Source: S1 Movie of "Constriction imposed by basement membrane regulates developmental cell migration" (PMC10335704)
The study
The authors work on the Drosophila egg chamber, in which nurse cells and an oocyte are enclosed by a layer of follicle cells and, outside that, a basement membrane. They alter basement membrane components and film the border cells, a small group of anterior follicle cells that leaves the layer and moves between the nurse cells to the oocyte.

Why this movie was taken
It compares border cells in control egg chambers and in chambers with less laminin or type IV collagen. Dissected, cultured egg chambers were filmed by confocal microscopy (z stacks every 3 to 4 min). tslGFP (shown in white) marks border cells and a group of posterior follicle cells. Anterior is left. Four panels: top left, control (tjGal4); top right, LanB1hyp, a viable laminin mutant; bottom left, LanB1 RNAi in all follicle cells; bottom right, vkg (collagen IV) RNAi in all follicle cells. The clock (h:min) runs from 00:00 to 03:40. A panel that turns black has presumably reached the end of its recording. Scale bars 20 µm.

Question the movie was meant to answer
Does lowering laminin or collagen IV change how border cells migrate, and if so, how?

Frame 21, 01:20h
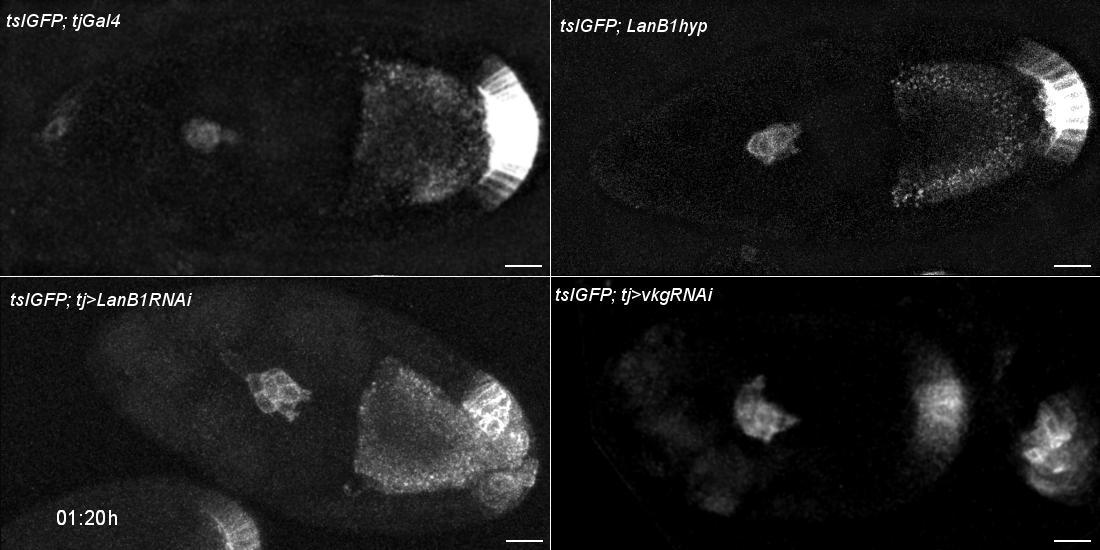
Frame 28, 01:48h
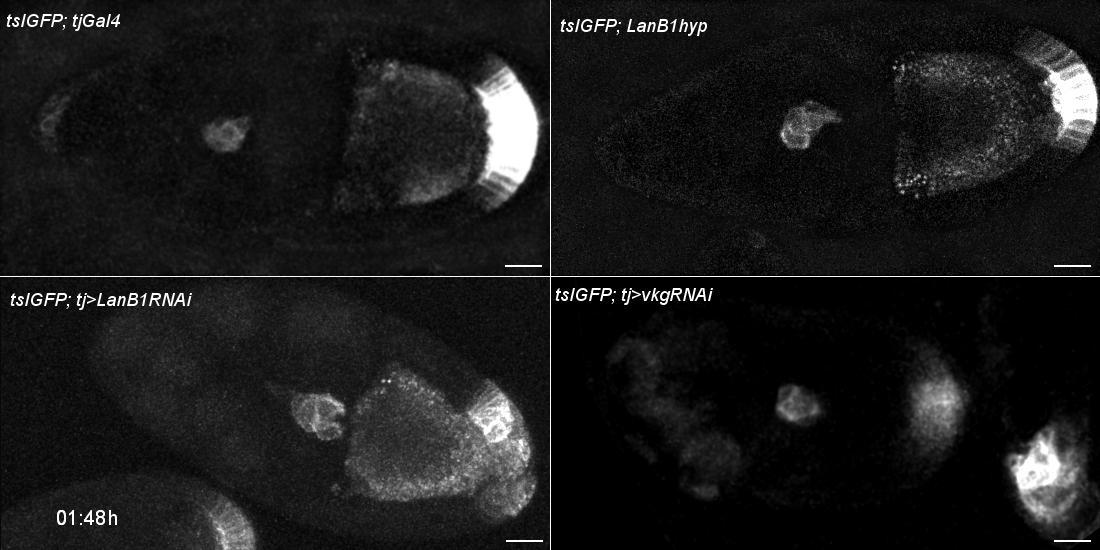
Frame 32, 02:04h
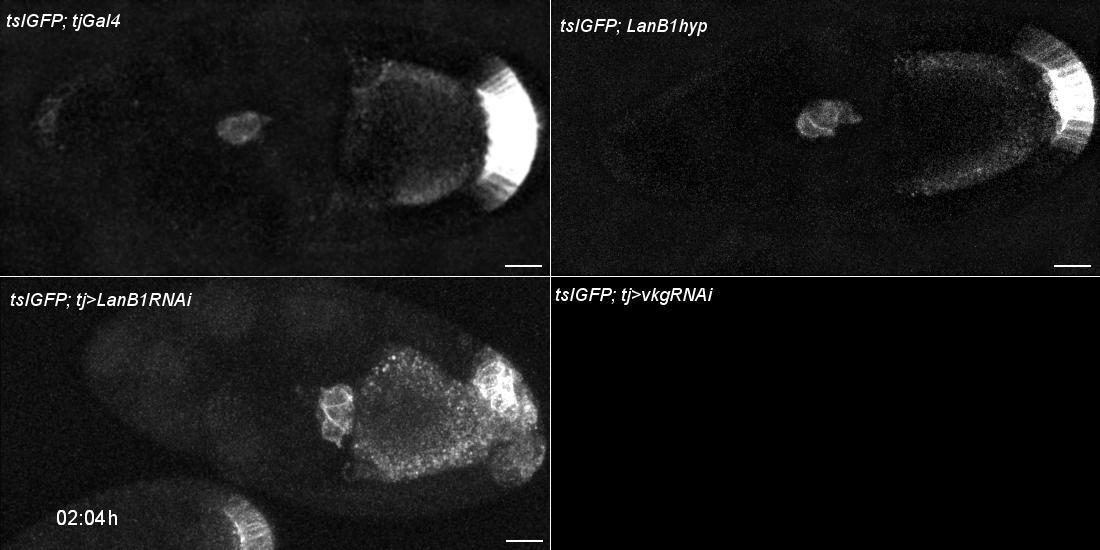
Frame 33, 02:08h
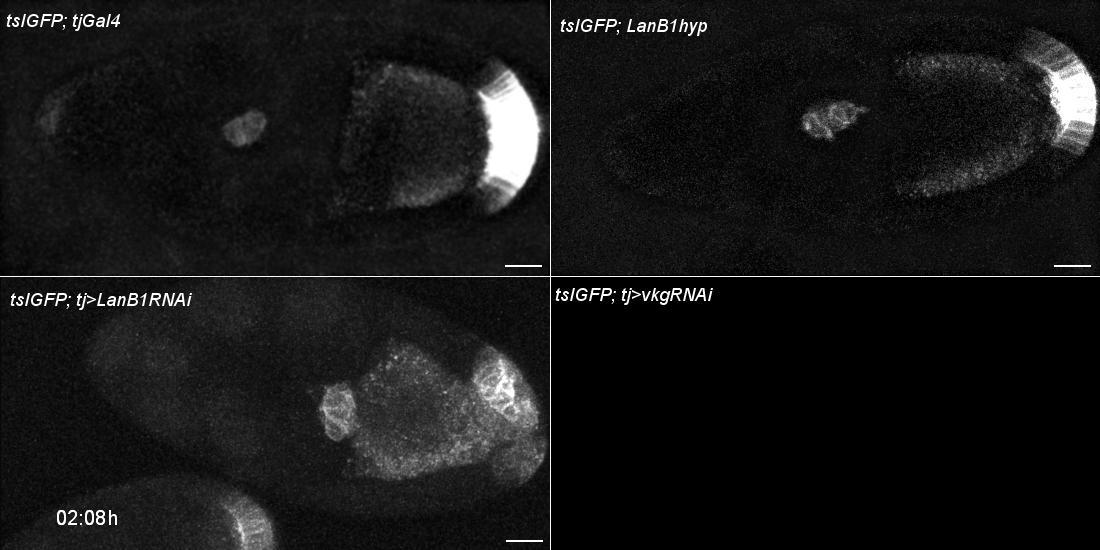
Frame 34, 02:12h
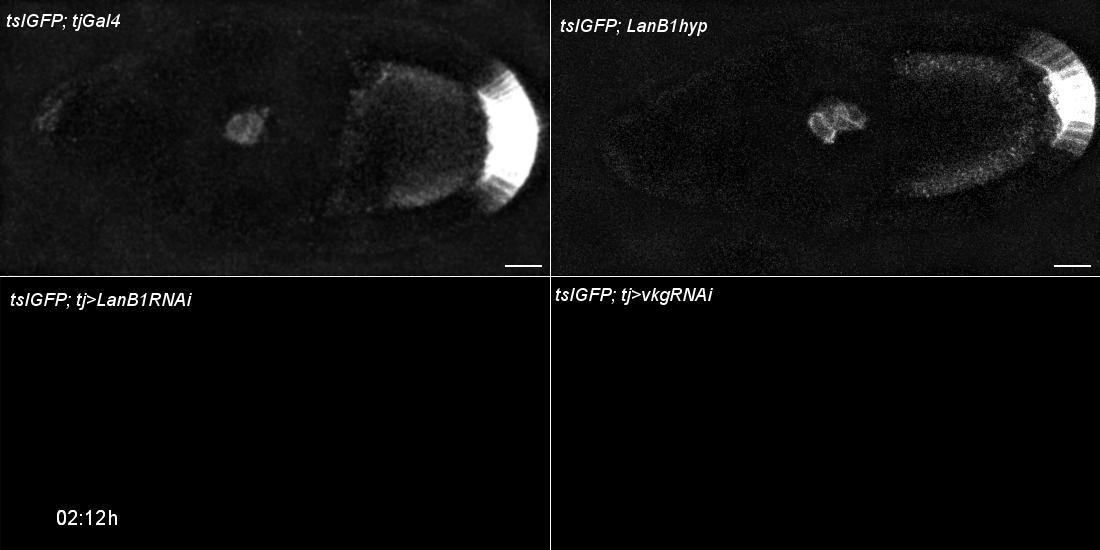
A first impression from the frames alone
The collagen IV-depleted cluster may have arrived, or its oocyte may be unusually short. Seen: the oocyte boundary cannot be made out in this panel. From about 01:36 the cluster draws in its side projection and rounds up. In the last step (01:48 to 01:52) it hardly advances relative to the cap. By panel scale, its centre ends closer to the posterior cap (roughly 75 µm centre to cap centre) than the control and LanB1hyp clusters do when they are near their oocytes (roughly 110-115 µm at last view), and at least as close as the docked LanB1 RNAi cluster. Inference: the notes' statement that it was still en route is not secured. Rounding followed by a pause resembles the docked LanB1 RNAi cluster, so this one may have reached a small or short oocyte, which would make it the earliest arrival. Alternatively, the oocyte is smaller still, or the hazy cap is tilted out of plane.

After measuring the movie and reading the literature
Collagen-depleted cluster nearly arrived; oocyte hidden by display
In the one collagen IV-depleted egg chamber shown, the migrating cells end about 5 µm short of the oocyte edge that the paper's own Figure 1 draws; the movie hides that oocyte because its display is cut to black.

The needed tests that could not be run come first: there is one vkg RNAi chamber, no membrane label and no raw stack. Contact with the oocyte, and any effect of collagen IV on oocyte length, are therefore untested.

The border cell cluster in that chamber was suspected to have reached an unusually short oocyte. The first reader was right that the oocyte cannot be seen. The panel is clipped: nurse cells, oocyte and outside all read zero. An edge finder that locates the oocyte in the other three panels at the start finds only cap haze here. Its invisibility says nothing about its size. The cluster does retract its projections and ends 74-76 µm from the cap centre, nearer than in the other three panels.

The final pause is not supported. The last two steps, 2.9 and 2.5 µm, match the run's mean of 3.0, whereas the control and LanB1 RNAi traces flatten.

Nor is roundness an arrival sign. In 6 of 7 tracked panels, this one included, the cluster is round in some frames while more than 20 µm short. In the S13 control it is round and stalled about 42 µm short, then moves on. Cap distance depends on oocyte size: two of three controls near arrival have oocytes of 78 and 84 µm.

The paper answers most of the question. Fig 1G' matches the last vkg frame and carries the authors' line for the oocyte membrane. The leading edge is about 5-6 µm short of it, closer than 5 of 6 comparison panels at their last view. The text says clusters reached the oocyte in all experimental chambers.

Against this reading: I rely on a hand-drawn line. The one weak intensity step I found lies about 8 µm anterior of it, and the cluster had not slowed. The implied oocyte, about 74 µm, is the shortest I measured, though only about 5% below the S3 control, and its share of chamber length (about 0.35) falls within the comparators' 0.29-0.44.

Earliest arrival cannot be secured: the movie clock ends at 01:52, the matching still says 2h 38min, an interval that 29 frames at 3-4 min cannot fill. Figure and movie also exchange the two laminin labels. These are queries for the authors, not biology.

Stopping at the oocyte, rotation with little advance and stiffness-dependent follicle shape are known. What is left as new is a measurement on one chamber. Interest is low.

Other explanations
A. Fully docked and paused: about 30%. For: compact shape, small gap, and the weak intensity step would put the lead at or past an edge. Against: no plateau; drawn line leaves a gap.
B. More than 20 µm short of a smaller oocyte: about 12%. For: membrane unseen, no slowing, and roundness occurs en route (6 of 7 panels). Round plus stalled en route is seen in 3 of 7 panels, some of it before departure; the clearest mid-path case is the S13 control, frames 41-43, about 42 µm short. Against: Fig 1G'.
C. Collagen depletion shortens the oocyte: about 6%. For: shortest oocyte measured here. Against: 5% shorter than the S3 control, ordinary share of chamber, n = 1. Cause untested.
D. Cap tilted or out of focus, biasing distance: about 20% as a contributor. For: hazy cap without resolved cells. Untestable without the stack.
E. Earliest arrival: not secured, about 40%. Movie clock ends at 01:52; the matching still says 2h 38min.

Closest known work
Nearest: PMC10335704 (opened, source). Same chamber, oocyte line drawn, arrival stated. Left as new: only the measured gap, path fraction and oocyte length, and the label and time mismatches; no new biology.
PMC10693066 (opened, passages): wild-type border cells stop at the oocyte. Same endpoint; no collagen depletion.
PMC5382290 (opened, passages): running and rotating modes, rotation giving little forward speed; compatible with slow rounded phases en route.
PMC6659696 (opened, passages): basement membrane stiffness guides follicle elongation, with collagen IV-depleted follicles among its cases; earlier stages, no border cells.
PMC5507772, PMC3291507, PMC11829772: abstracts only, not opened. Five searches found nothing on border cell arrival or oocyte length under vkg RNAi.

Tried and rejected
Averaging and log-stretching vkg frames to reveal the oocyte: fails because of clipping. Gradient edge finder: works at the start of 3 of 3 other panels, unreliable at their end, not usable in vkg. Last-step pause: not found as a mean of 6 tracker settings. Roundness as an arrival sign: rejected, 6 of 7 panels are round en route. Cap distance as an arrival measure: rejected; panels near arrival span about 87-125 µm without vkg. Automatic chamber outline: failed for S3 control, so no share is given for it. Choosing between the 1:52 and 2h 38min clocks by speed: laboratory-frame displacement gives about 0.76 and 0.54 µm/min, the former nearer the plotted vkg points, but cap-relative speeds run low in other panels too: not decisive.

